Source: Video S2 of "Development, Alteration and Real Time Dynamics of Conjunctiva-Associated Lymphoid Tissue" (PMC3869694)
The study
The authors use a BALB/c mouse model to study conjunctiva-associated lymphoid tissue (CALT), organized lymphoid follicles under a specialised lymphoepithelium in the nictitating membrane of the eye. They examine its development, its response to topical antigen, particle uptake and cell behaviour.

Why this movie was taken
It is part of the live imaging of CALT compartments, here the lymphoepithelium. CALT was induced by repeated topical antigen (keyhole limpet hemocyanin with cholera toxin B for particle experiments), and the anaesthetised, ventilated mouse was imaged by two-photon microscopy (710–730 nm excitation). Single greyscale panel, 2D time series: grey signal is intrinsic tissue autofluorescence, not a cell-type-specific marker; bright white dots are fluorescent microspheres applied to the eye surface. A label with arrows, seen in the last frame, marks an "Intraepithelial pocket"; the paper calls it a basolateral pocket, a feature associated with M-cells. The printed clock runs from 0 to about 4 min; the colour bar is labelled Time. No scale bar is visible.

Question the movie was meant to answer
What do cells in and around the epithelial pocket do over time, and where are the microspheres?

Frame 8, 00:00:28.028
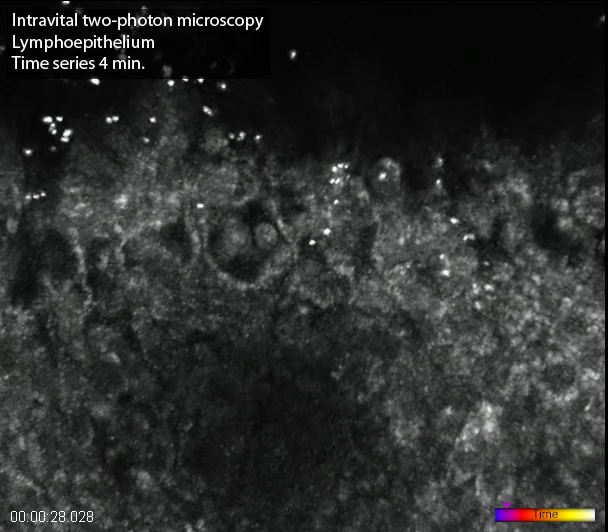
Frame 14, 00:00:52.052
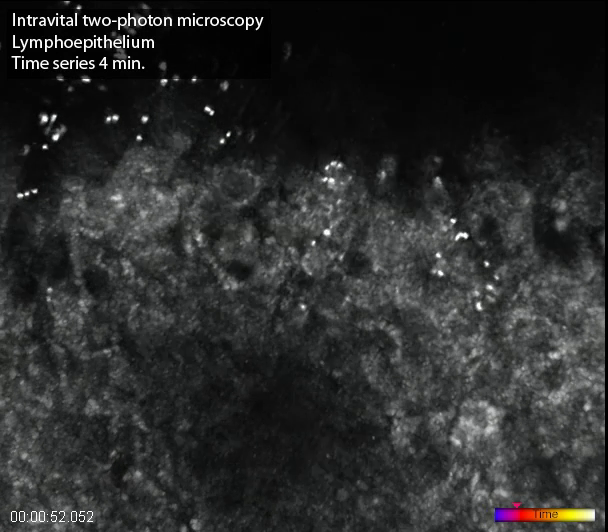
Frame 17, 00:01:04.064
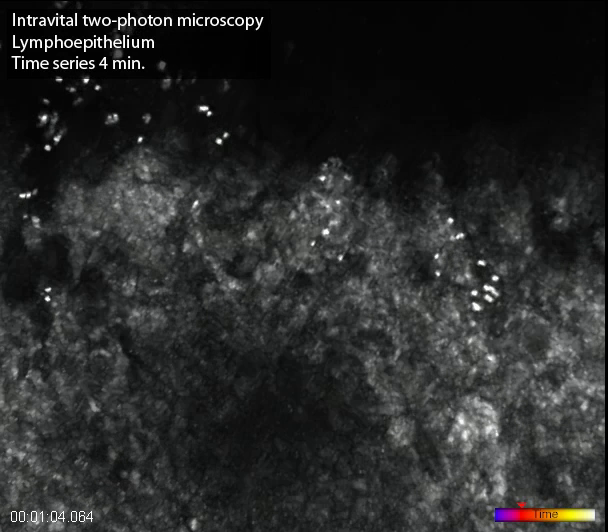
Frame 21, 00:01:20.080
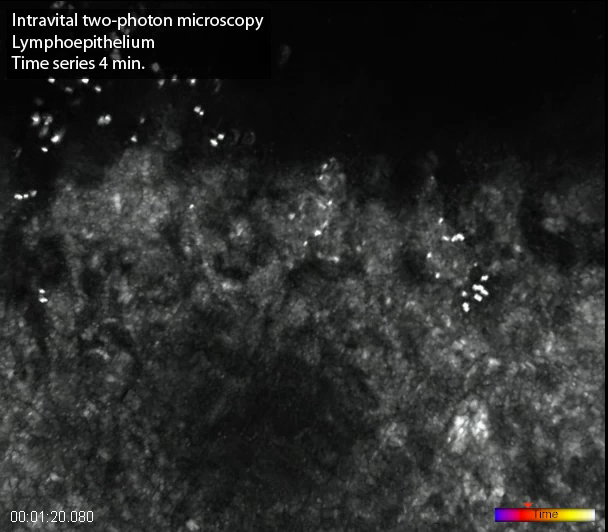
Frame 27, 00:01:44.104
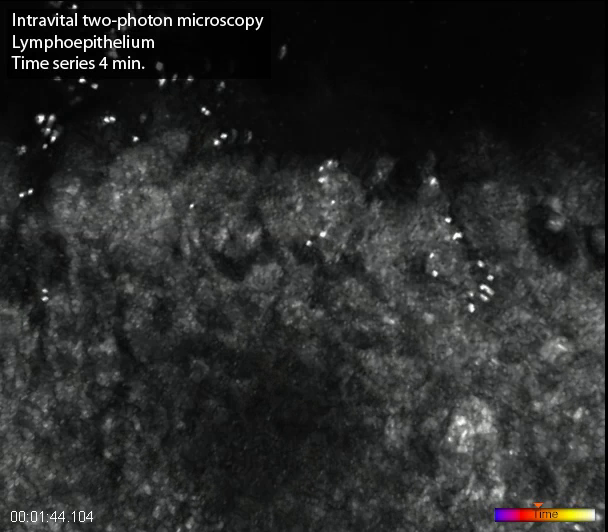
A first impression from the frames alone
A space under lodged beads is filled by a cell body and emptied twice. Seen: the dark space fills by about 00:00:52, reopens by about 00:01:20, fills again with a bright rounded lobe by 00:02:16, and is empty by 00:02:28. It then stays empty. The beads above keep their places and distant epithelium keeps its pattern. Inference: leukocytes may repeatedly visit a site where particles are held, patrolling and leaving without visibly taking a bead. One plane cannot say whether this is the same cell returning, different cells, or one cell moving in depth. The authors' label on this space in the replay supports traffic but not its purpose.

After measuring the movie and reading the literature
A gap under trapped beads fills twice
In a mouse eyelid lymphoid patch, one gap under trapped plastic beads fills and empties twice in four minutes as pale cell-like bodies move up into it, a spot the authors already marked as cell traffic, and gaps near beads fill no more often than gaps far from them.

Tests the claim needs but cannot have: a volume, a cell reporter and a second comparable movie. So whether one or two cells are involved, what they are, where they go and why are untested. The test of bead association could be run and came out against the first reader's idea.

The event is real. One gap beneath the lowest bead of the second file, beside the epithelial pocket, goes from about 0.6 to 1.46 of local brightness by 0:52, down to 0.42, up to 1.62 at 2:16 and down to 0.57 at 2:28. Only 1% of 300 boxes swing as much. The 61 frames are shown three times, so there are two cycles. Sideways drift is too slow to cause them. Neighbouring tissue does not return to the same picture when the gap fills again, while the gap does, which speaks against a rocking plane. Surface-bead and epithelial brightness do follow the site weakly (r 0.47, 0.37), so a small focus part is not excluded.

The reading of visitors that come to the beads and leave is not supported. In 2 of 2 cycles the rear border of the pale body rises toward the beads as the gap empties, and in 2 of 2 its front rises in the bead column. A retreat would do the reverse. Gaps near beads are not favoured: of boxes that ever go dark, 7 of 21 within 25 px of a bead fill at least once, against 34 of 71 at 50-100 px.

The direction has limits. The front does not rise clearly in a column 10 px left or, for the second event, over all rows 5 px right. Most of the mass at the gap's foot stays still, and pattern just below right moves down. At frames 27-30 upper and lower parts are continuous, then they part. One cell extending twice, or moving up and returning outside the plane, remains possible.

I commit, at about 65%, to two successive upward passages of cell-like material through this one gap. The authors already marked this column 'Cellular traffic' and wrote that cells migrate into and from the pocket. Figure 6B shows a separate cell-bead encounter; Figure S1 is cell counts. The nearest opened papers describe pocket lymphocytes (PMC6547658; PMC4404297) and movement between epithelial cells (PMC8941121). What is left is the shared direction of two passages, too few to call a portal. The other two movies are one low-magnification field and cannot repeat or refute it.

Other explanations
1. Patrol of held beads, then leaving (first reader). For: the gap is under beads; no bead seen taken. Against: 0 of 2 exits retreat downward; fills are no commoner near beads. Among boxes that ever go dark, at least one fill occurs in 7 of 21 within 25 px of a bead, 18 of 41 at 25-50 px, 34 of 71 at 50-100 px, 8 of 21 beyond. About 6%.
2. One cell, or one elongated cell, moving up twice or extending a lobe twice while its lower part stays. For: upper lobe and lower mass are continuous at frames 27-30 and then part. Against: the first body has merged with tissue above before the second rises. About 14%.
3. Stationary cell carried through the plane. For: slow drift and defocus are real. Against: neighbours do not recur with the cycle. About 9%.
4. Shape change of pocket wall or epithelial cell. For: the lobe is continuous with tissue beside the pocket at frames 35-37. Against: both leading borders rise from below in the bead column. About 6%.

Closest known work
PMC3869694 (source; opened): same place labelled as traffic; lacks timing, direction and succession. This is the nearest. Left as new: only that 2 of 2 passages at this one gap went upward.
PMC6547658 (opened, passages): M-cell pockets hold DCs, T and B cells, and B cells take antigen there. Other organ, labelled cells; no repeated passage through one gap in the passages read.
PMC4404297 (opened, passages): IgA+ cells near M-cell pockets inferred from fixed sections to move in and out of the epithelium.
PMC8941121 (opened, passages): gut intraepithelial lymphocytes move along the basement membrane and between epithelial cells, with back-and-forth 'flossing'. Other tissue.
PMC6456621, PMC8437435 (abstracts only): leukocytes reuse crossing sites in vessel walls, not epithelium.

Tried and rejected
Lateral drift: too slow. The automatic bead track jumps to the neighbouring bead, lastingly after frame 40, so fixed or registered traces are used. Focus swing: bead brightness against site r 0.47 (surface beads), -0.04 (second file), -0.19 (right file) and epithelial brightness r 0.37. The 0.47 and 0.37 go against me and leave some room for a plane effect; neighbouring texture does not recur. Lagged motion: site shift -9 and -10 px per 12 s (r 0.82, 0.83), -10 being the search limit. Of 156 control windows 10 were strongly upward and 4 strongly downward; two of the 10 are the adjoining column with the same body, so upward shift is uncommon, not unique. Bead proximity: no enrichment. Two or more fills: 10 of 300 unregistered boxes, 8 of 330 registered, most of these close to the site and so not independent. Withdrawn from the first version: that a body clearly seen below then rises whole into the gap; the lower mass largely stays. Failed script at a check rerun at a check. No scale bar, so no um/min. S3 brightness test is at another scale and not used.

